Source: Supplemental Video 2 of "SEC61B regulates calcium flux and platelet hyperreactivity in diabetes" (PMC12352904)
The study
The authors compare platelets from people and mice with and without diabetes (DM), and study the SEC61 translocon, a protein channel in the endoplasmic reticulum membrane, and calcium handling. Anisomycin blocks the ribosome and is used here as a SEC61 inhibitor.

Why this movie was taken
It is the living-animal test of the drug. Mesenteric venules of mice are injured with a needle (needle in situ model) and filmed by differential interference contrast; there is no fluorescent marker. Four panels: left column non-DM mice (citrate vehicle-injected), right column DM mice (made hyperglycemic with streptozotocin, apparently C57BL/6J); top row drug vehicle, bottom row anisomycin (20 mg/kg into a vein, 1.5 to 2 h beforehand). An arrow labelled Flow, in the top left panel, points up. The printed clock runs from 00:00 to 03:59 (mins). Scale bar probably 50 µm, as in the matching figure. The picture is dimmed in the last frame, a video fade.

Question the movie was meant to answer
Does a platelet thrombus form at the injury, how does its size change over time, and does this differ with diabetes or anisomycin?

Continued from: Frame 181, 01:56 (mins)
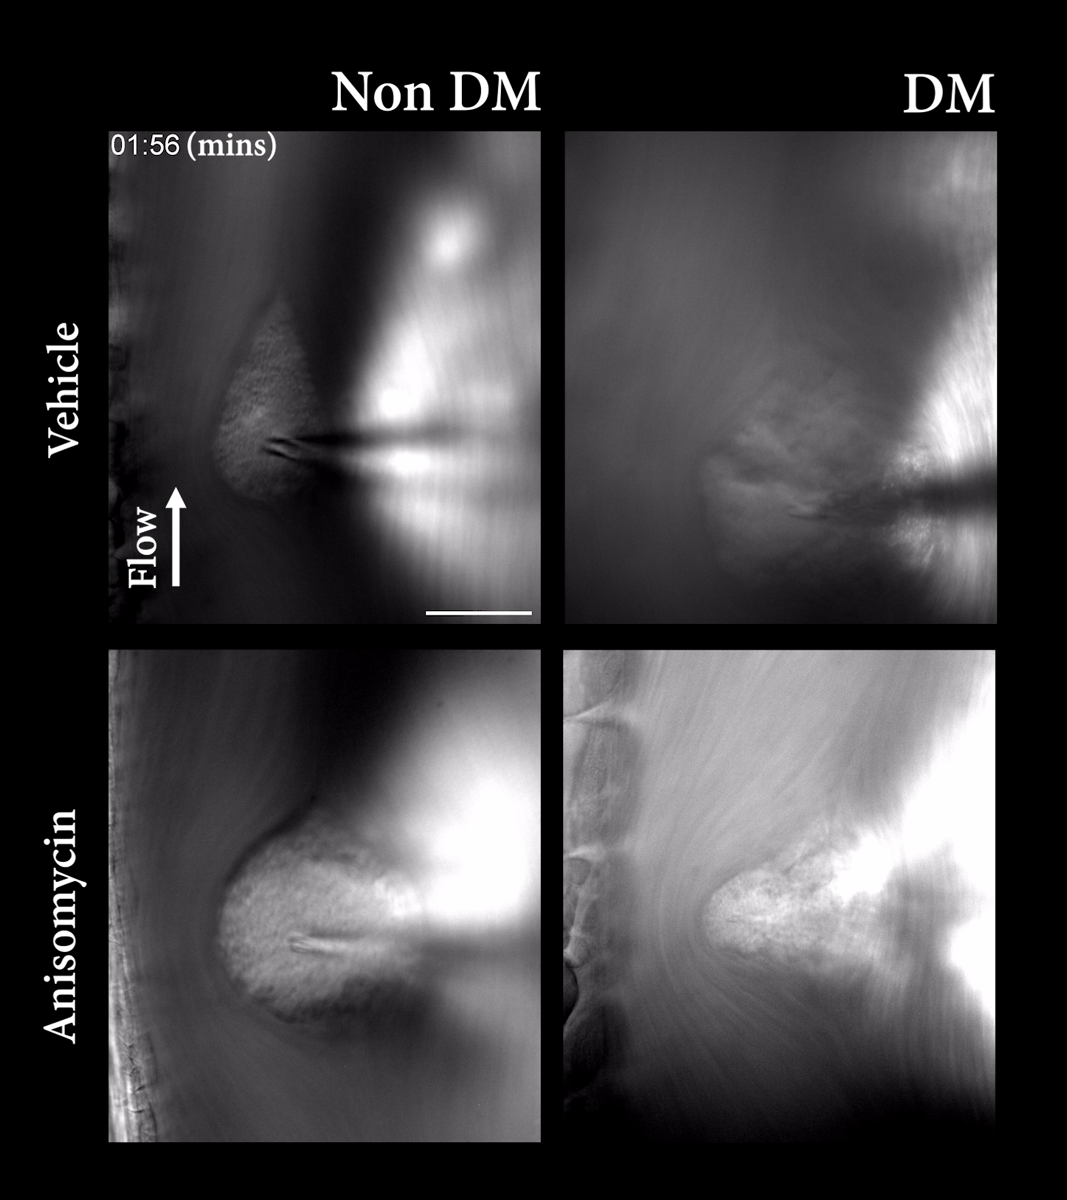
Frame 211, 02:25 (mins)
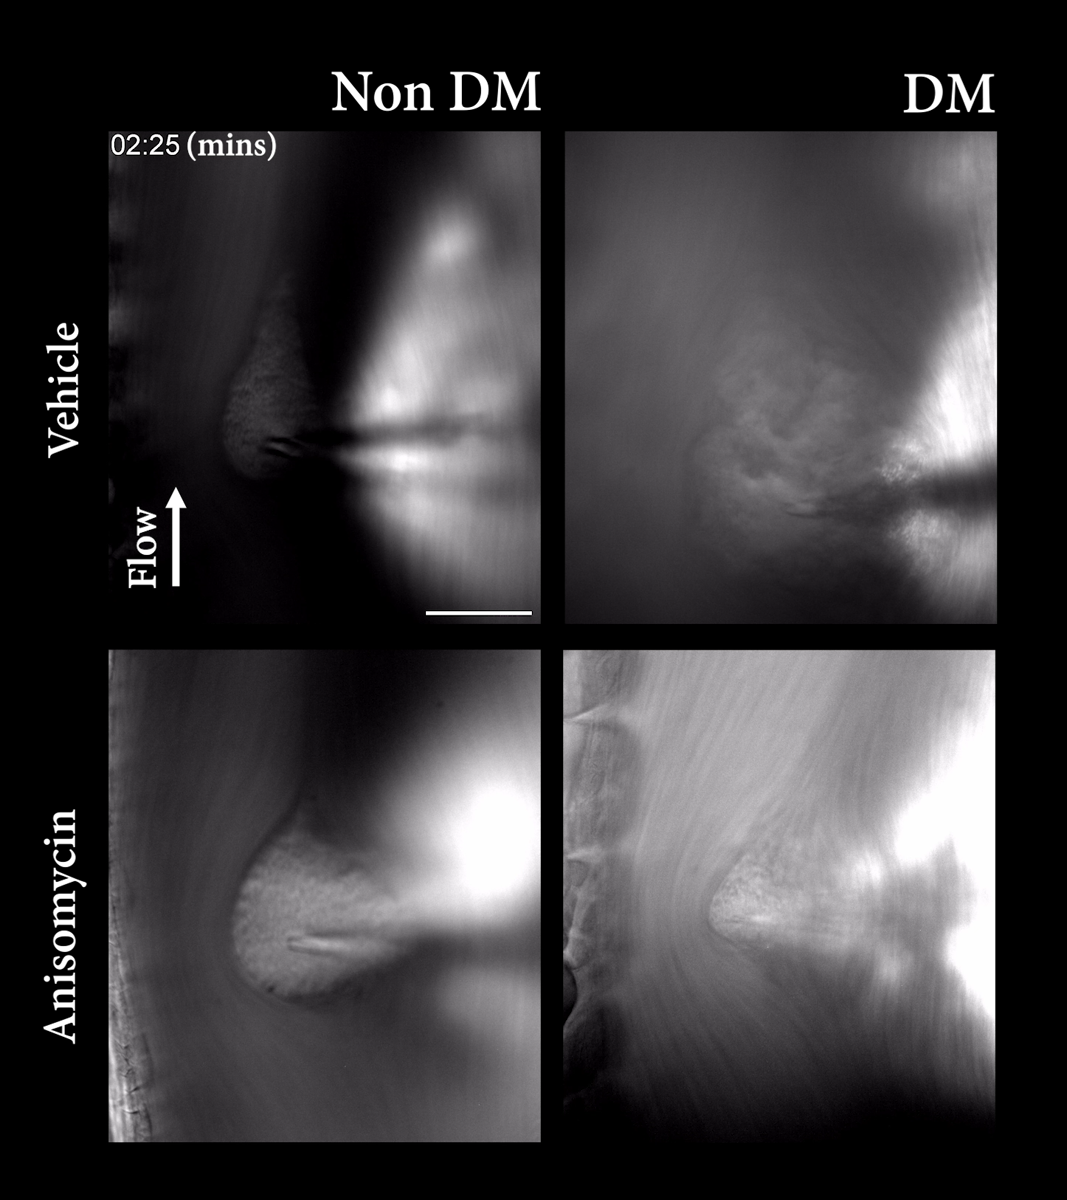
Platelets in both non-DM mice and the treated DM mouse are still being lost on balance, leaving smaller, streamlined masses, while the DM vehicle thrombus still extends. In both non-DM thrombi the upstream edge draws back toward the needle by about 10 µm if the bar is 50 µm, and the downstream end stays pointed; the vehicle one also narrows as its tip thins. Their areas fall by about 30% in 29 seconds. The retreat is gradual and leaves a continuous granular body with no visible embolus, so single platelets or tiny clumps are probably slipping away from the outer shell; actomyosin-driven packing could contribute, and unlabelled platelets do not separate the two.

The DM anisomycin thrombus pulls back only about 5 µm from the stream but loses more on the opposite side: granular material along the needle shaft thins, and faint blood streaks begin to show there. Its area almost halves.

The DM vehicle thrombus lengthens downstream by roughly 25 to 30 µm and shows folds and gaps, perhaps loosely packed platelets, but its edge remains blurred. Sustained growth here supports a diabetes effect that anisomycin might limit, with one vessel per condition.

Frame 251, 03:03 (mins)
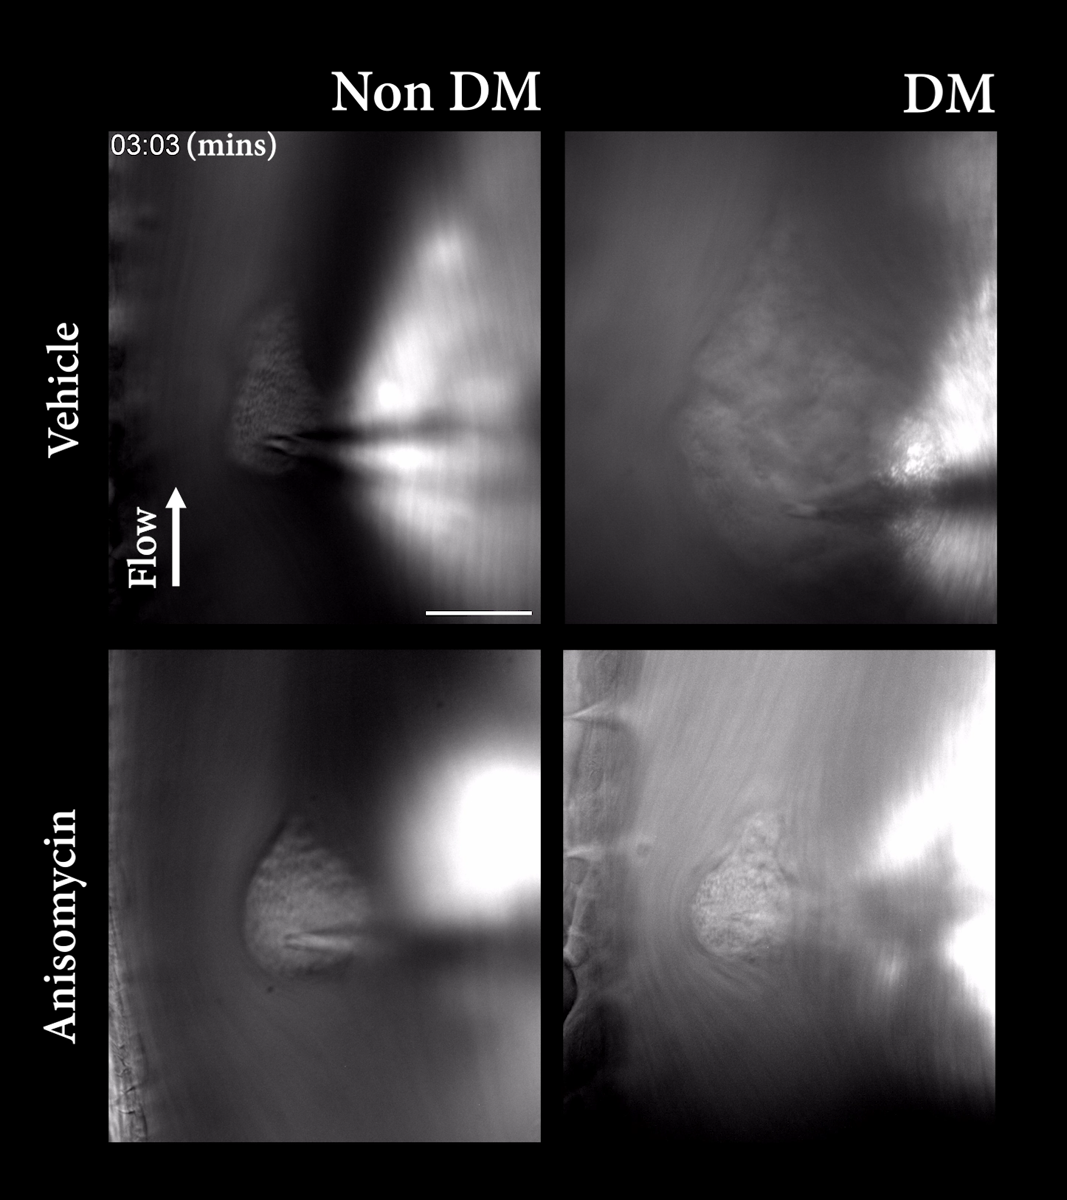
Platelet recruitment has resumed in the anisomycin-treated DM mouse, while the DM vehicle thrombus pulls further ahead. In the treated DM venule, the granular material along the needle shaft clears by 2:44, leaving a compact knot roughly 35 µm wide on the tip alone. Blood streaks now run on both sides of it, so the clearing is probably a real loss of platelets rather than focus. The knot then regrows to about 45 µm wide and 70 µm long if the bar is 50 µm, mostly downstream; the tip still disturbs the flow, so it can keep capturing platelets. The retreat there was therefore temporary.

The DM vehicle thrombus lengthens downstream by about 30 µm and edges into the stream, so capture still exceeds loss despite uncertain borders.

The non-DM vehicle thrombus keeps its tip until 2:44, then is blunt by 2:54; that step suggests shedding more than gradual contraction, although no fragment is seen leaving. The non-DM anisomycin thrombus shrinks steadily on its upstream and wall-facing sides, more like piecemeal loss or packing. Round single cells, about 7 µm across, appear unblurred near the opposite wall of the non-DM vehicle venule from 2:44 to 3:03, while red cells smear into streaks; they are probably leukocytes rolling slowly along the endothelium.

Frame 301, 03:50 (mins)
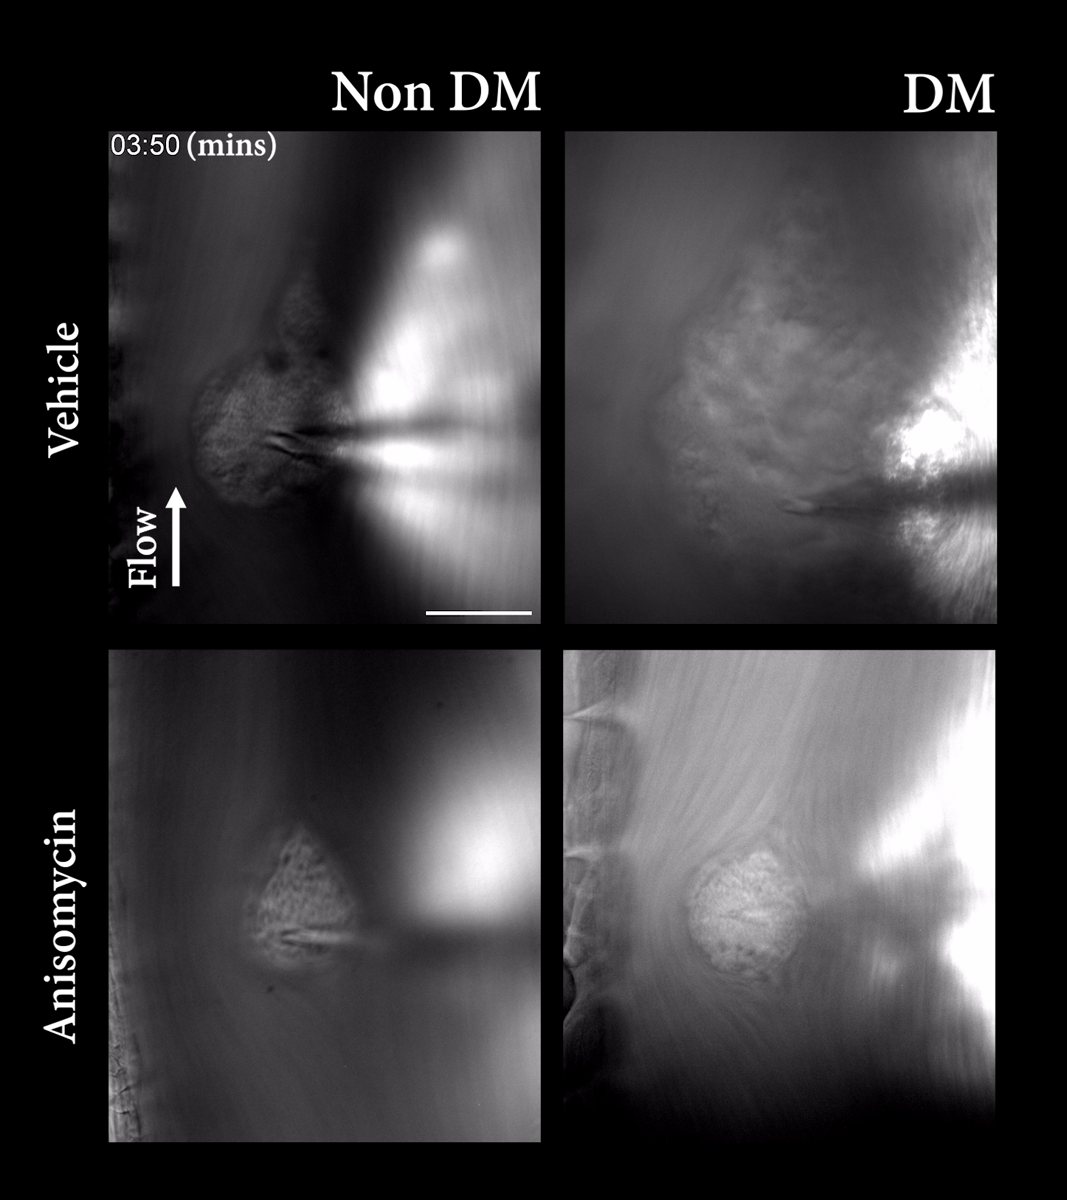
Recruitment has restarted in the non-DM vehicle mouse, so its shrinkage was temporary. From 3:13 its platelets build upstream and into the stream, roughly doubling the area and widening the thrombus from about 40 to 70 µm if the bar is 50 µm. A downstream lobe, faint at 3:23, is clear by 3:32, and by 3:50 a gap lies beside it. Growth on the flow-facing side points to direct capture from blood; what restarted it is not visible.

The treated DM thrombus loses its granular downstream cap, leaving a thin cone by 3:32, yet widens to about 55 µm and advances upstream by about 15 µm, becoming a round mass: platelets are lost from the wake while others are captured in front. The treated non-DM thrombus narrows to under 50 µm by 3:32, then holds as a small cone. At 3:23 only, a pale tuft about 20 µm long lies just beyond its tip, possibly a fragment leaving, and hazy material then fringes its stream-facing side, perhaps loosely held platelets.

The DM vehicle thrombus remains by far the largest, advancing about 15 µm into the stream and some 30 µm further downstream, still blurred. Both treated thrombi are now smaller than their vehicle counterparts, which fits anisomycin limiting sustained growth with or without diabetes, but the non-DM gap opened only in this interval and each condition is one vessel.

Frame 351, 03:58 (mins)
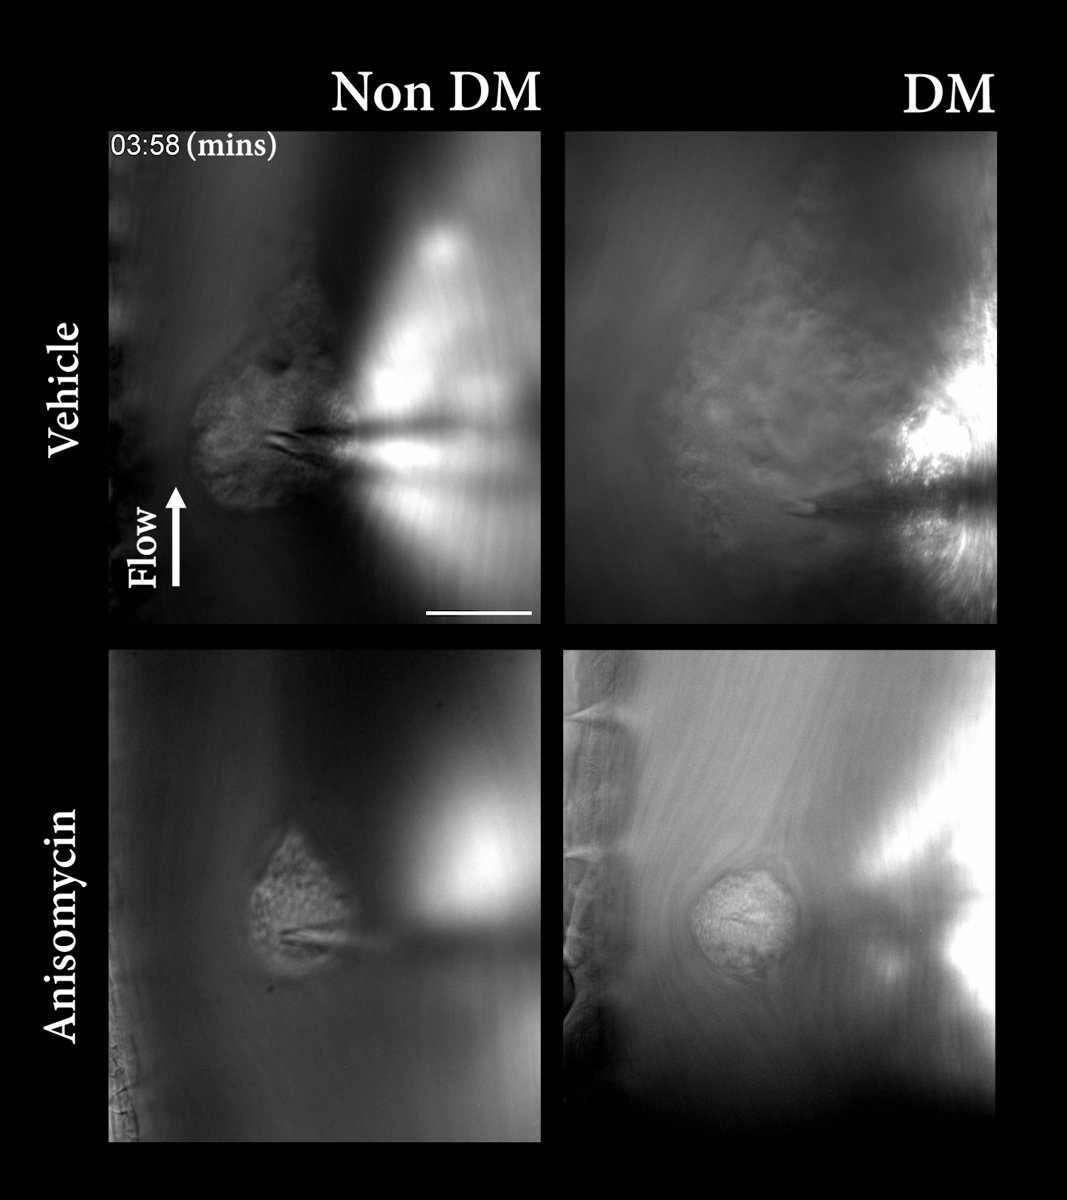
Three thrombi hold roughly steady over these last 8 seconds, but the treated DM thrombus is losing platelets on balance. Its body narrows from about 54 to 47 µm if the bar is 50 µm, and its downstream apex, pointed at 3:52 to 3:54, draws back about 10 µm by 3:58 to leave a rounded end, while blood still curves past. No embolus is seen, and a focus change could add to this, but the retreat of the apex runs through successive images, which favours loss from the sheltered side.

The non-DM vehicle thrombus stays about 70 to 75 µm wide, with its downstream lobe and gap intact. The DM vehicle mass remains by far the largest, about 115 µm across despite its blurred border, and the treated non-DM thrombus holds near 50 µm as the hazy fringe on its stream side clears.

Overall, these platelets adhered and aggregated under anisomycin, but the treated thrombi ended smaller. That fits weaker sustained growth, perhaps from less ER calcium leak supporting integrin activation. Earlier work supports a calcium link, since force-driven αIIbβ3 binding was raised in diabetic platelets only when extracellular calcium was present (PMC5852038). Calcium was not measured here, though, and with one vessel per condition, needle placement and flow remain alternatives.

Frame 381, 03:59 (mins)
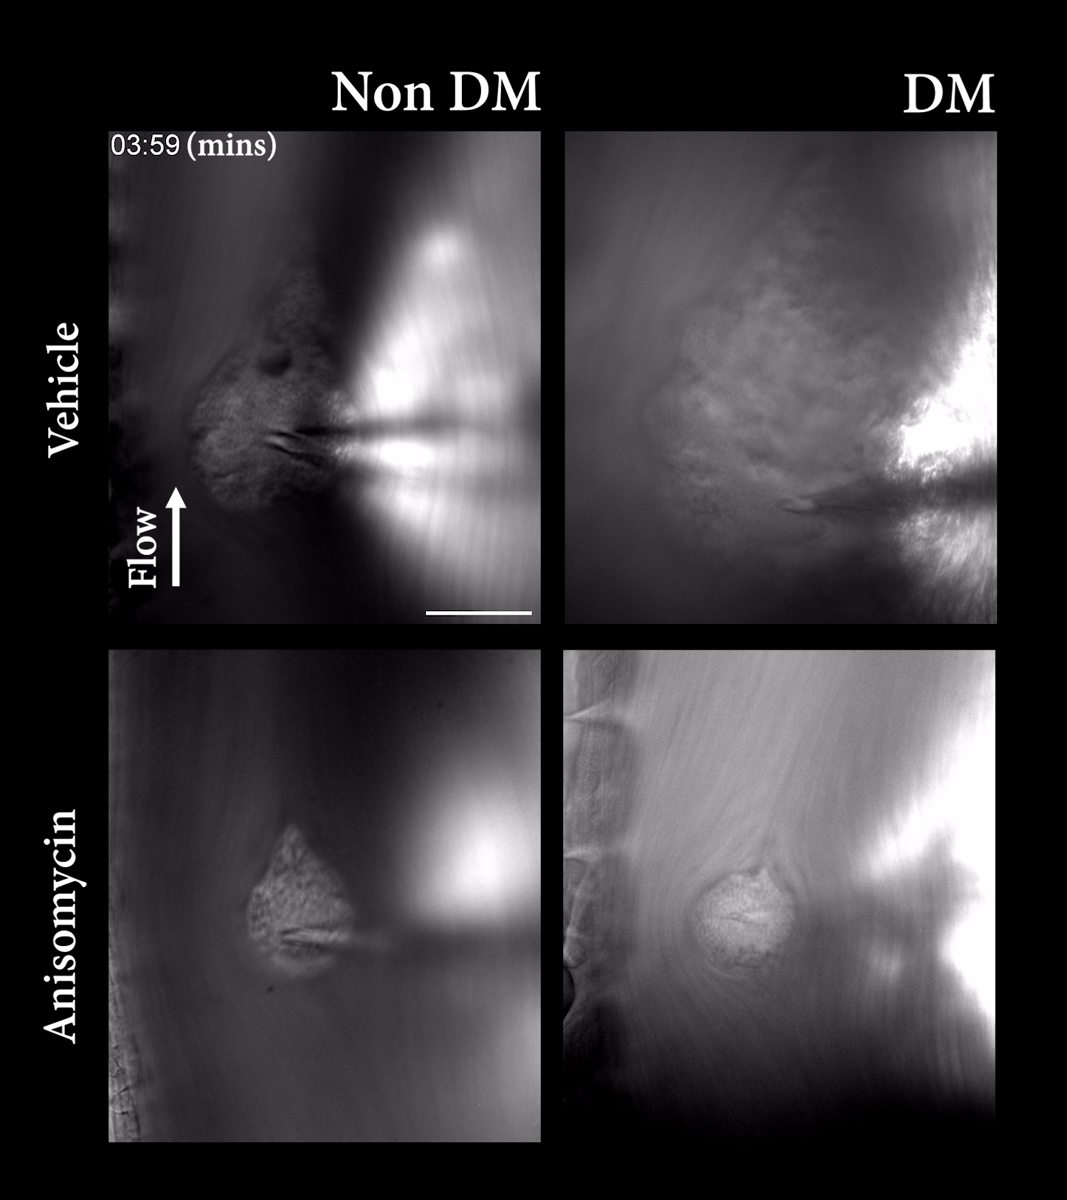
None of the four thrombi grows, fragments or occludes its venule over this last second, which is too short for much platelet gain or loss. The gap in the non-DM vehicle thrombus looks sharper and the DM vehicle edge shifts slightly, but both changes are within the movement expected from pulse and focus.

The treated DM thrombus shows a small nub at its downstream end, with blood streaks converging just beyond it where the two streams around the thrombus meet. Platelets could hardly build a new cap in a second, so the nub is probably existing material moving into focus, and the rest of the apparent point is flow. The apex still lies about 10 µm short of where it was at 3:54 if the bar is 50 µm, so the recent shrinkage stands.

The final ranking holds: the DM vehicle thrombus is the largest, the non-DM vehicle next, and both treated thrombi are smaller. Anisomycin therefore spared adhesion here but may have limited sustained growth; separating SEC61 calcium leak from blocked translation or vessel differences needs calcium measurements and more mice.

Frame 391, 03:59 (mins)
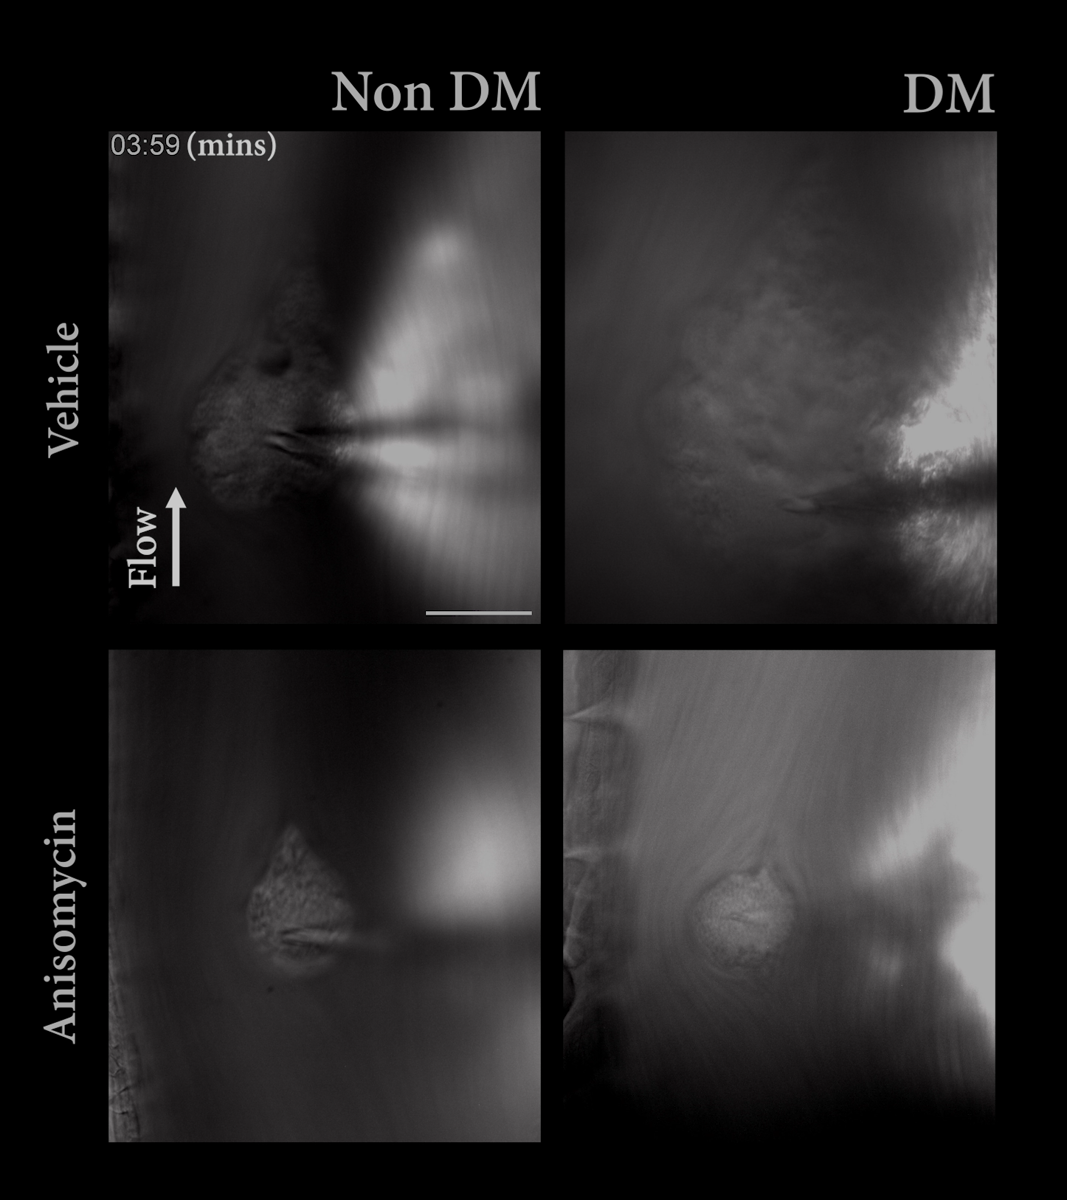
The platelets cannot change here, because this is the previous view held still and dimmed: the labels fade with it and the clock does not advance. The dimming does not mean that the aggregates are thinning or dissolving, and the frame adds no evidence that they are stable.

My earlier summary of "limited sustained growth" needs refining for the treated non-DM mouse, where the thrombus grew fastest, peaked near 1:27 at roughly 9,000 µm² if the bar is 50 µm, then shrank to about a quarter of that. That course fits poor retention better than weak recruitment. It need not be the drug: in earlier work on this model, untreated non-diabetic aggregates also grew for about two minutes and then shed their outer platelets (PMC5852038), and the non-DM vehicle thrombus here shrank before regrowing. Anisomycin might weaken the calcium signalling that keeps αIIbβ3 active, but this is a guess, and each condition is one vessel.

